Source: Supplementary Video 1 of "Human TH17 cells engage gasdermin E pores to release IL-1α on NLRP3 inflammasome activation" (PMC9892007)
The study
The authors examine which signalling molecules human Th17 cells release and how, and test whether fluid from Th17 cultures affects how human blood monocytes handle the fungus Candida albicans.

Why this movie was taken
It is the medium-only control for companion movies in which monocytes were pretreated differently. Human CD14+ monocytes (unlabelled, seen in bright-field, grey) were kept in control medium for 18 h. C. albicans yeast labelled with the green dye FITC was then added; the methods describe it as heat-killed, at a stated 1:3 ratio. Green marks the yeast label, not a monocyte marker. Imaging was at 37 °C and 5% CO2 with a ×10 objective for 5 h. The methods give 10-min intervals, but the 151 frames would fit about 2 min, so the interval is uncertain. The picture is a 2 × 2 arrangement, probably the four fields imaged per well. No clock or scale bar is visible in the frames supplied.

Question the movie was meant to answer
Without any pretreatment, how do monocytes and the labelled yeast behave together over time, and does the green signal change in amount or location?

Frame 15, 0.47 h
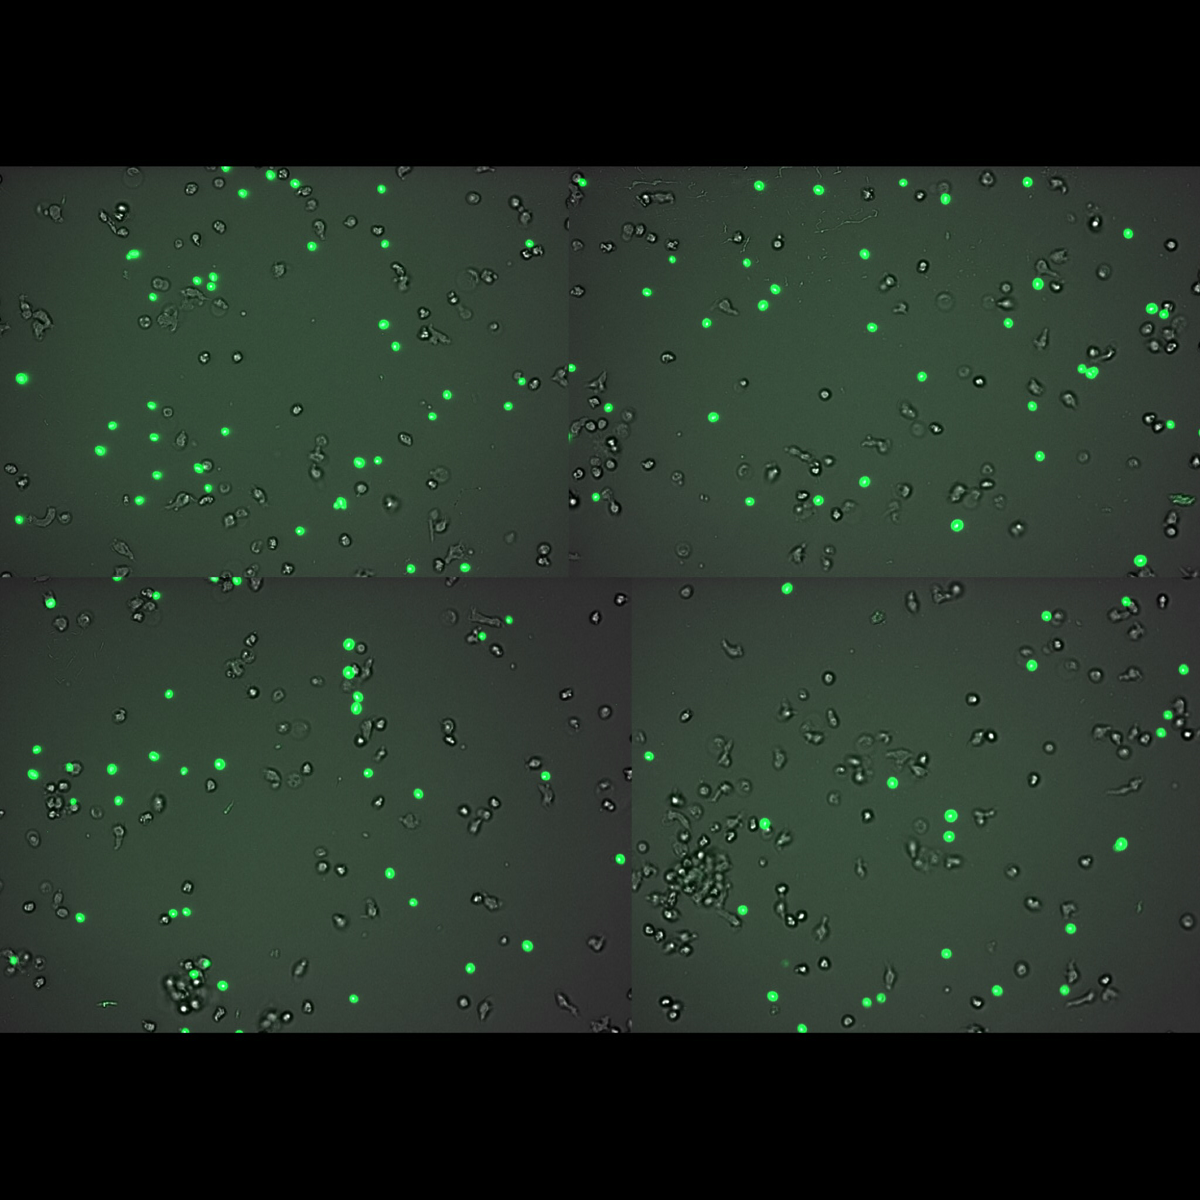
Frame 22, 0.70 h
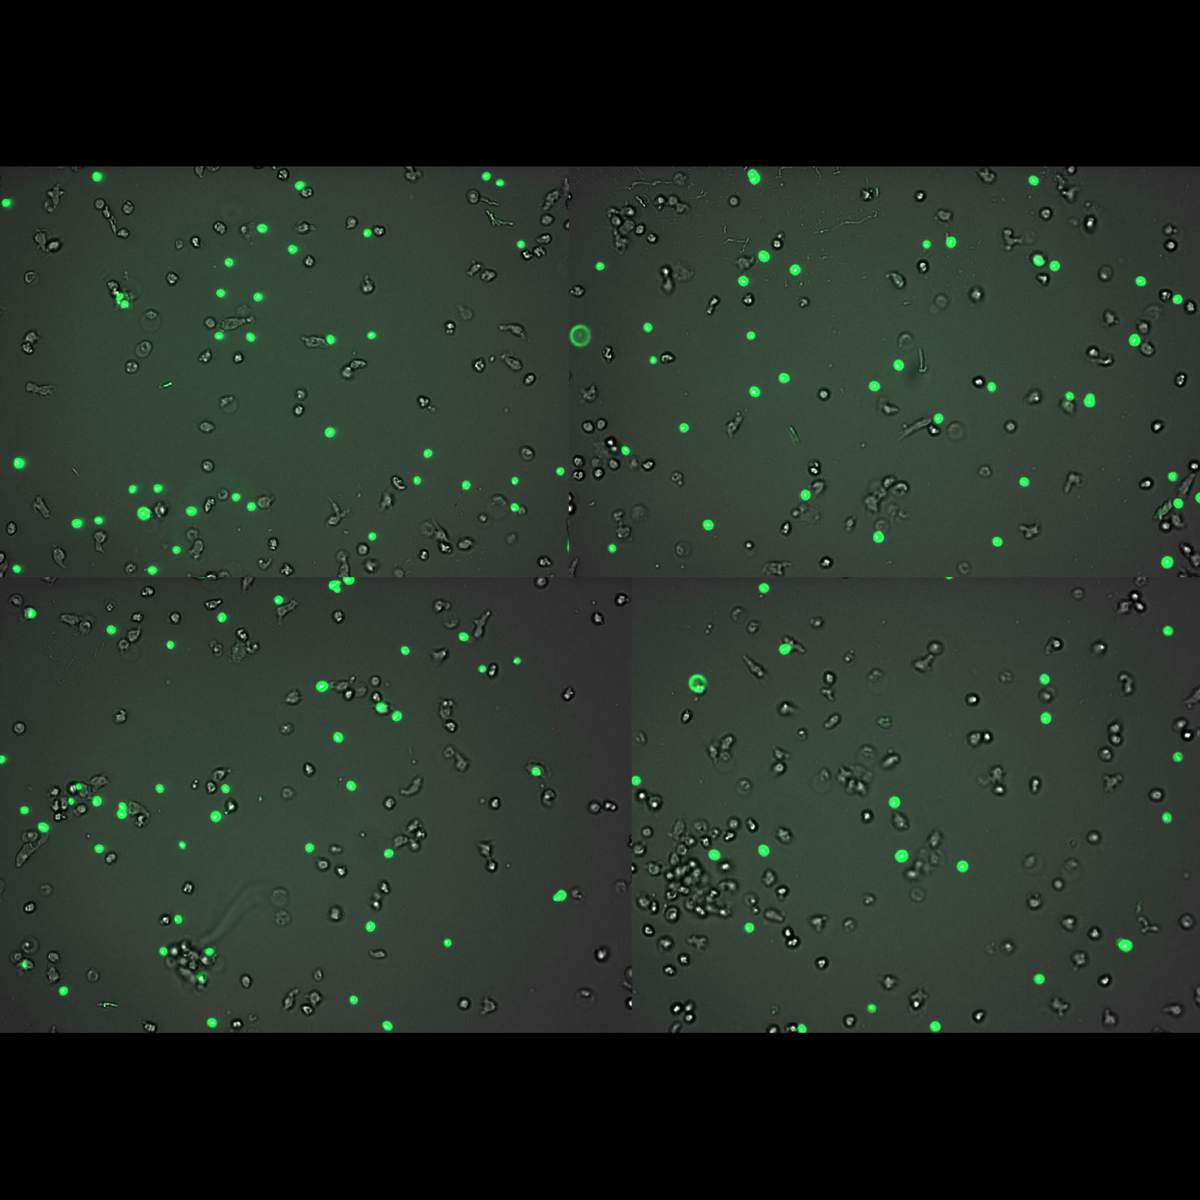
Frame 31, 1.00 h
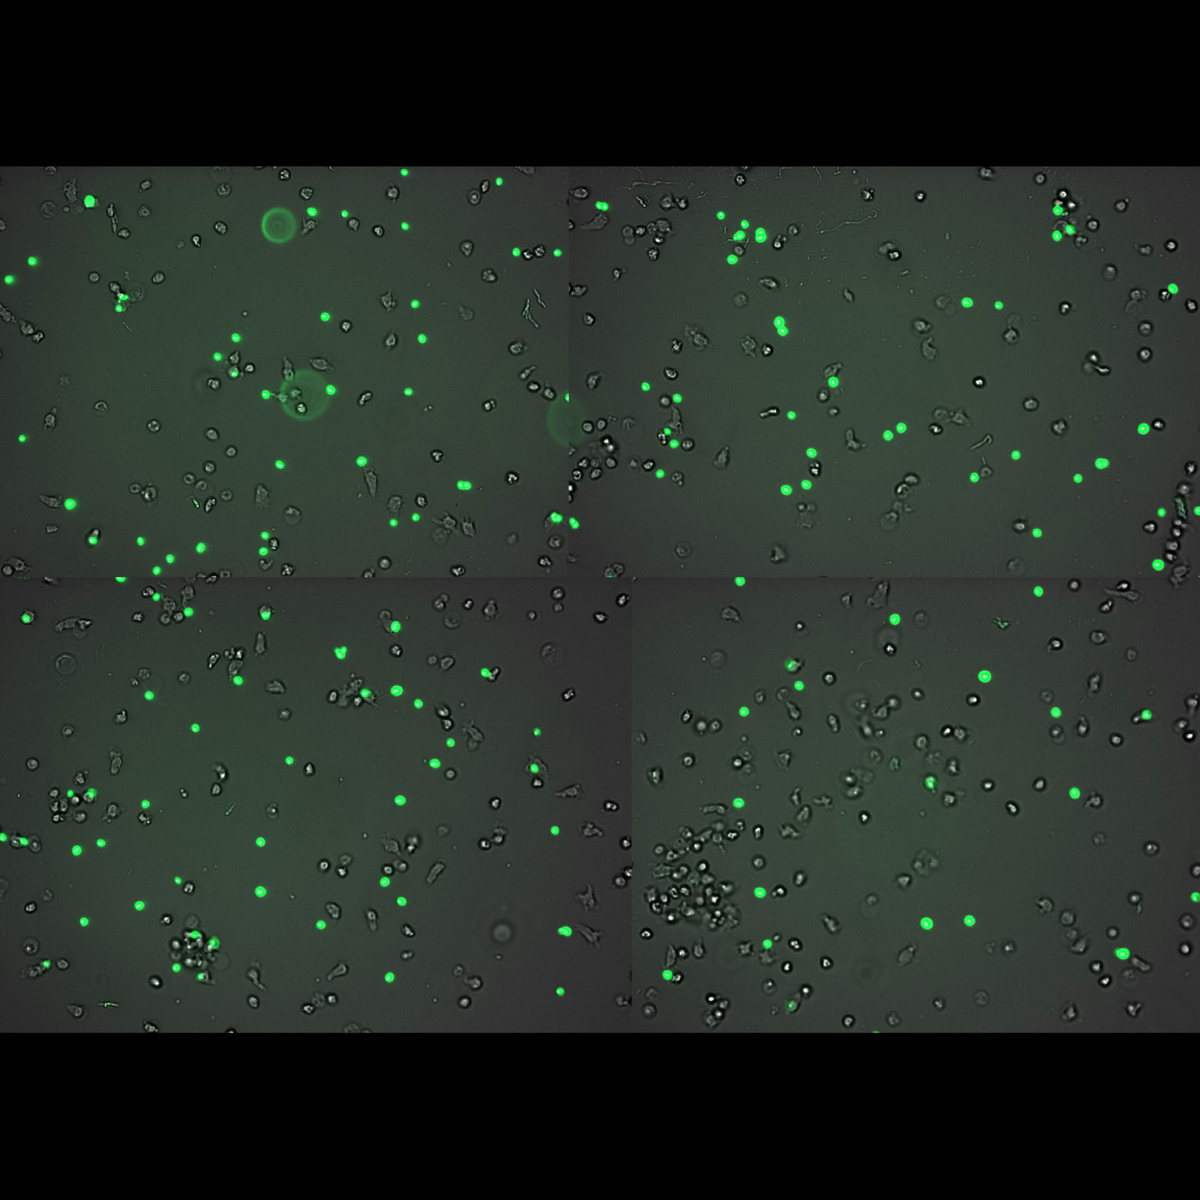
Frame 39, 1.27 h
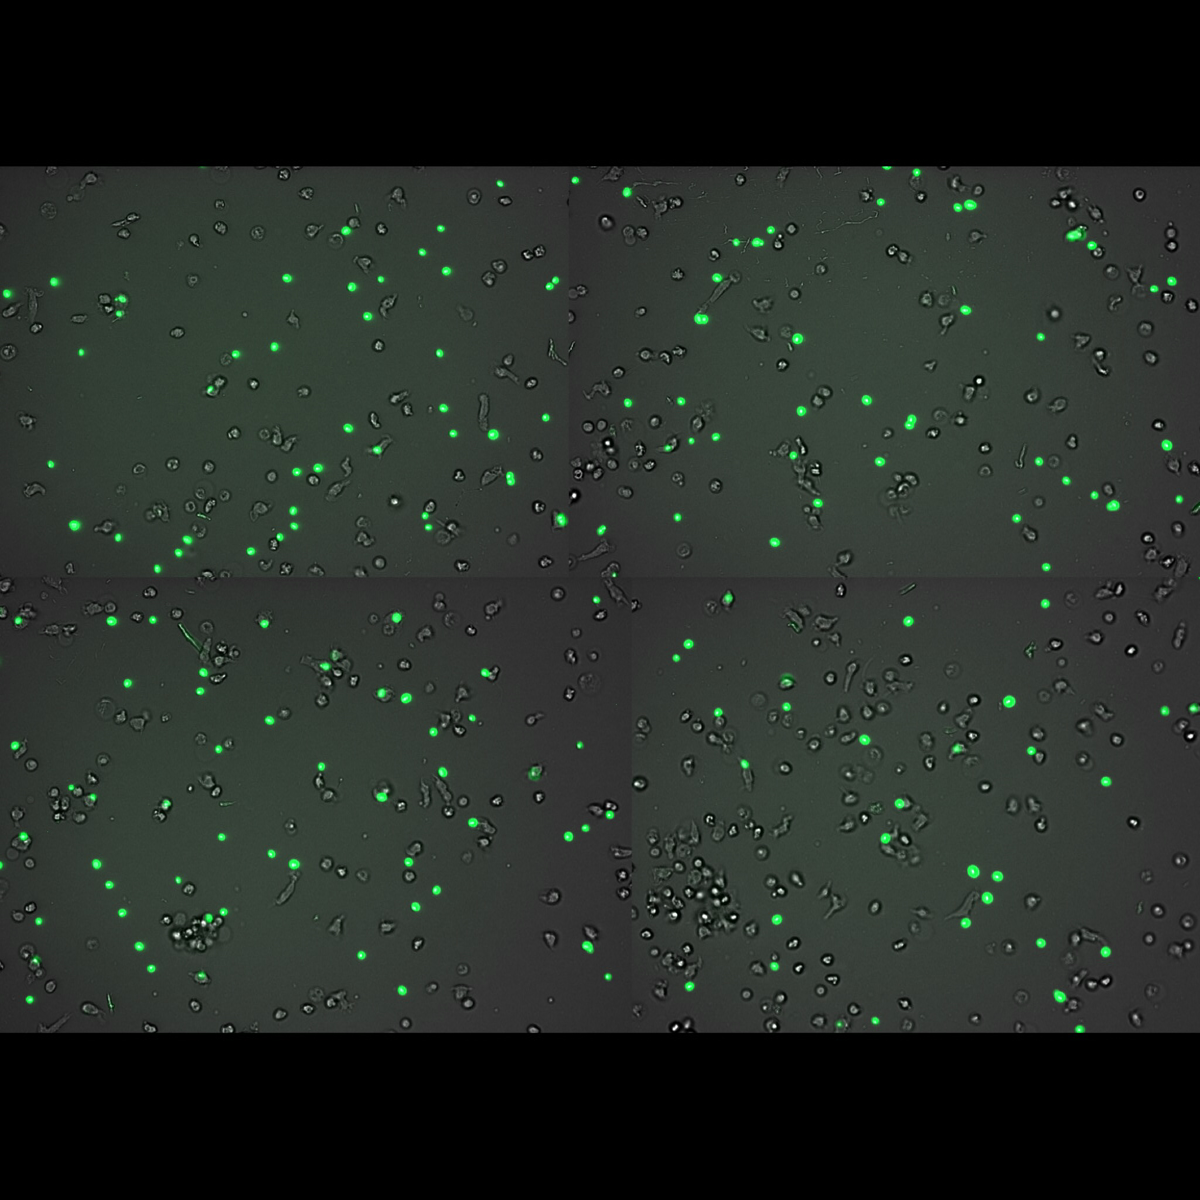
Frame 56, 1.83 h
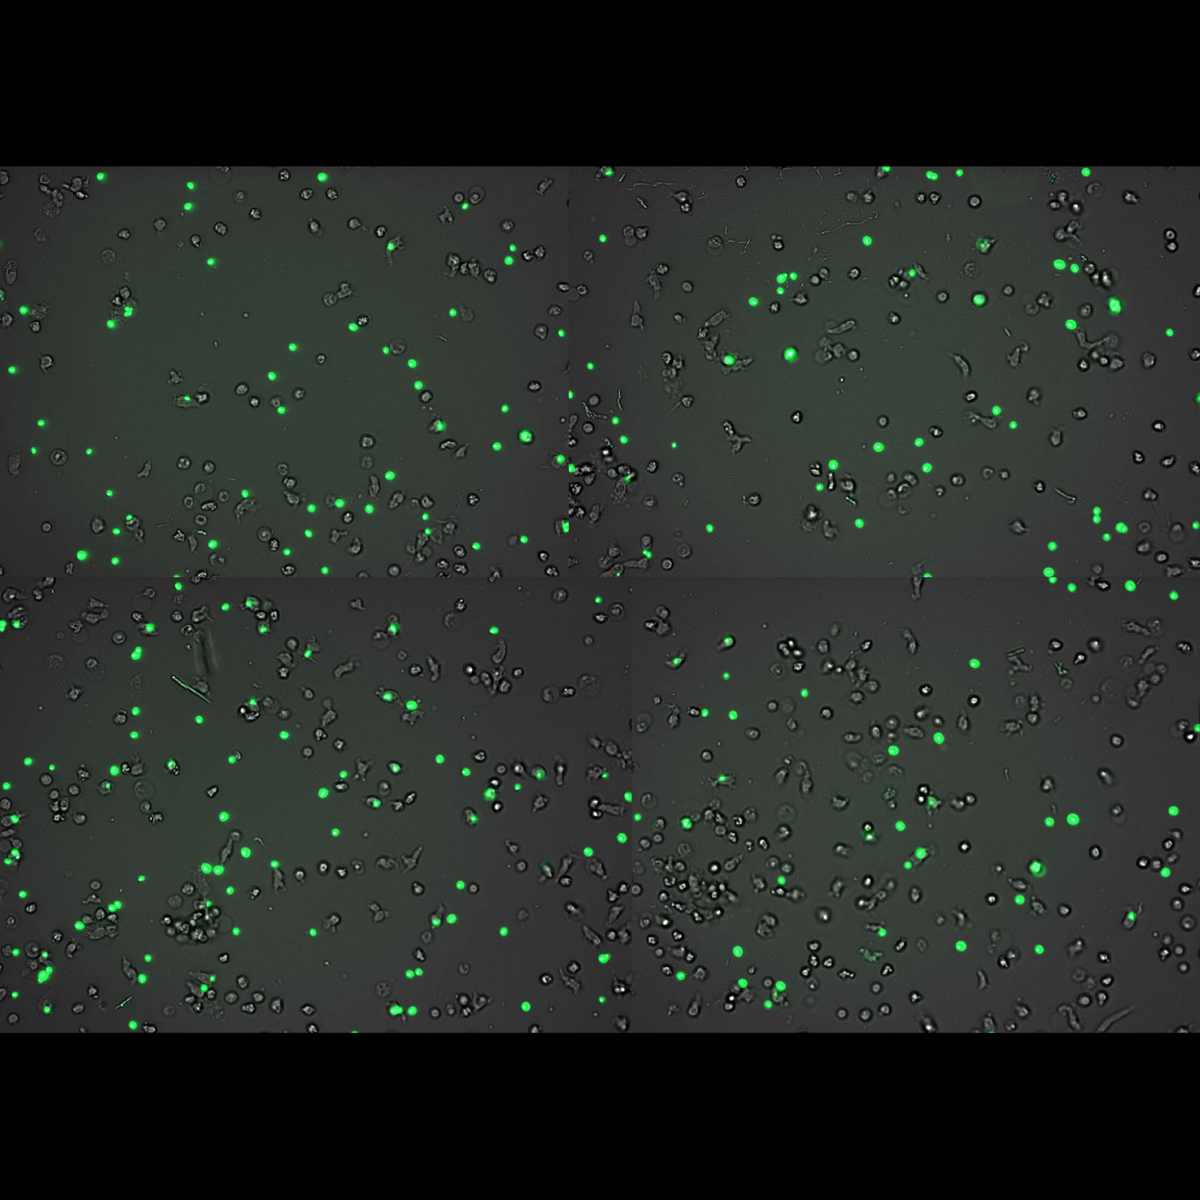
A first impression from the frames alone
Held yeast label stays bright for over an hour, then collapses to a dim speck, suggesting a delayed second step after binding. Frames and notes: one monocyte keeps a bright yeast from about 0.5 h, and its label falls by about three-quarters between about 2.1 and 2.4 h while free yeast fade little. Another cell's label falls by more than half within about 12 min of contact. Of 37 followed labels, 14 lost about two-thirds or more, nearly all at cells. Established: FITC dims in acid, and phagosomes usually acidify within minutes of closing. Inference: unprimed monocytes may hold yeast on the surface, or in an open cup or non-acid phagosome, for a long and variable time before a switch-like step. If so, the hold-to-fade delay, rather than contact number, may be what Th17 fluid changes. Quenching, digestion and dye loss are not separated here, and times depend on the uncertain frame interval.

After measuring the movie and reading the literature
Yeast held by monocytes sometimes dim suddenly, late
A minority of dye-labelled yeast held at human monocytes lose over half their green signal within a few frames, some after tens of frames of holding, while the yeast body stays visible; whether acid, enclosure or dye loss causes this was not tested.

The first reader saw a yeast held by a monocyte for over an hour whose green FITC label then collapsed. FITC dims in acid, so this could mark a delayed second step after binding. The tests that would show this (a pH-insensitive dye, an outside-only quencher, a block of acidification) cannot be run on these movies. The cause is therefore untested.

The yeast is there. A monocyte meets it near frame 17, carries it, and between frames 67 and 70 its signal falls by more than half. The hold was not steady: the signal had nearly halved beforehand, and saturated pixels had dropped from 34 to about 3, so the display hid a slope.

It is also unusual. Of 132 fitted fading tracks across four movies, 31 favoured a step of at least half, and 18 of those came 30 or more frames into the track; in the control the numbers are 3 and 2 of 12. At least five of 15 automatic control fades were swaps or crowding. Only one clean long hold followed by a step was confirmed by eye in the control.

The step itself is sound where checked. In 16 of 16 tracks chosen after the fact, 14 from companion movies, green fell to 0.27-0.49 of its earlier level in 1-7 frames while the yeast's bright-field spot remained and most other yeast changed little. That argues against refocusing, lamp changes or loss of the yeast for these 16. Two results count against a clean contrast: 6 of 62 free tracks also showed brief large drops that I did not inspect, and free yeast dim by about 44% over the movie. No free track ended below one-third, but those tracks are short.

Steps occur in all four conditions, so they do not mark unprimed monocytes. Fading per tracked frame was not measurably different between control and Th17 fluid, although more dim spots accumulated with Th17 fluid. With one well each, neither settles it.

The simplest inference is a variable wait, engulfment, then prompt acid dimming. One control yeast fits directly: free, touched, then dim within a few frames. Mouse macrophages acidify Candida phagosomes about two minutes after engulfment, and beads in epithelial cells enter slowly and acidify fast. Several other yeast lay over flat cells for tens of frames first; at x10, on top and inside look alike, so late acidification after enclosure, or dye loss, remains open.

The paper counts FITC-positive monocytes and shows 2 h snapshots; I found no fading times in it. This is a modest new case of known phagosome behaviour.

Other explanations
1) Already enclosed in a non-acid or leaky compartment that acidifies late (about 20%). For: 1181 and 661 lie within the cell outline for tens of frames; in 1181 green fills the rounded cell at frames 37-44. Against: at x10, lying on top, or defocus on rounding, looks the same.
2) Sudden dye loss or leakage (about 15%). For: in 1181 a disc around a core vanishes, leaving a speck. Against: no cell-wide green is visible by eye after the 12 steps shown; diluted dye could be missed.
3) Focus or movement (about 5% for the checked steps). Against: bright-field spot kept in 16 of 16, loss sustained and in integrated signal.
4) Tracking swap or crowding: at least 5 of 15 control fades; not excluded for the 6 free-track drops or the candidates not checked further.
5) Saturation turning a slope into a plateau: contributes in 1181, and possibly in other saturated tracks; it cannot make the nearly unsaturated fall at frames 67-70.

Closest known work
Nearest: PMC4324242 (passages opened). Live imaging of mouse macrophages; phagosomes with heat-killed C. albicans became LysoTracker-positive a mean 2.2 min after engulfment (3.5 min in bone-marrow macrophages). Same: heat-killed Candida, timing per phagosome. Differs: mouse cells, acid dye, clock from engulfment rather than contact.
PMC9589029 (passages opened): C. albicans phagosomes acidify a median 2 min after engulfment; timing differs by fungus.
PMC2699028 (abstract and introduction passages opened): beads on epithelial cells, internalization 23-32 min, acidification 3-4 min; a real-time acidification readout follows binding to acidification. Same logic of slow uptake then fast change; different cells and particle.
PMC9302974 (abstract opening only): stochastic acidification in Cryptococcus infection.
Left as new: only the description in human monocytes with FITC Candida that some labels fall in a step after a long tracked hold (18 of 132 fits). No paper on that was found in five searches.

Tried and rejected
Th17 fluid changes the hold-to-fade delay: not supported. Fades per 1000 tracked frames, first 60 frames: control 3.6 (95% CI 1.6-5.8), Th17 3.3 (2.2-4.5), depleted 2.0 (0.9-3.3), IL-1alpha 3.7 (2.0-5.5). One well each, swaps included, and control tracks are shorter (median 41.5 against 105 frames), so a difference is not excluded. Against this null: more dim held spots by the end with Th17 fluid (46% below 4000, control 21%), but starting brightness, background and hold length also differ.
Unprimed cells as the special case: rejected, since steps occur in all four movies.
Reading the clock from Fig. 8d: no usable match; results stay in frames. About 2 min per frame is assumed; companion movies of 140 and 111 frames make it uncertain.
Not run: a sharp-drop search on free tracks by eye, and a contact time for every step.

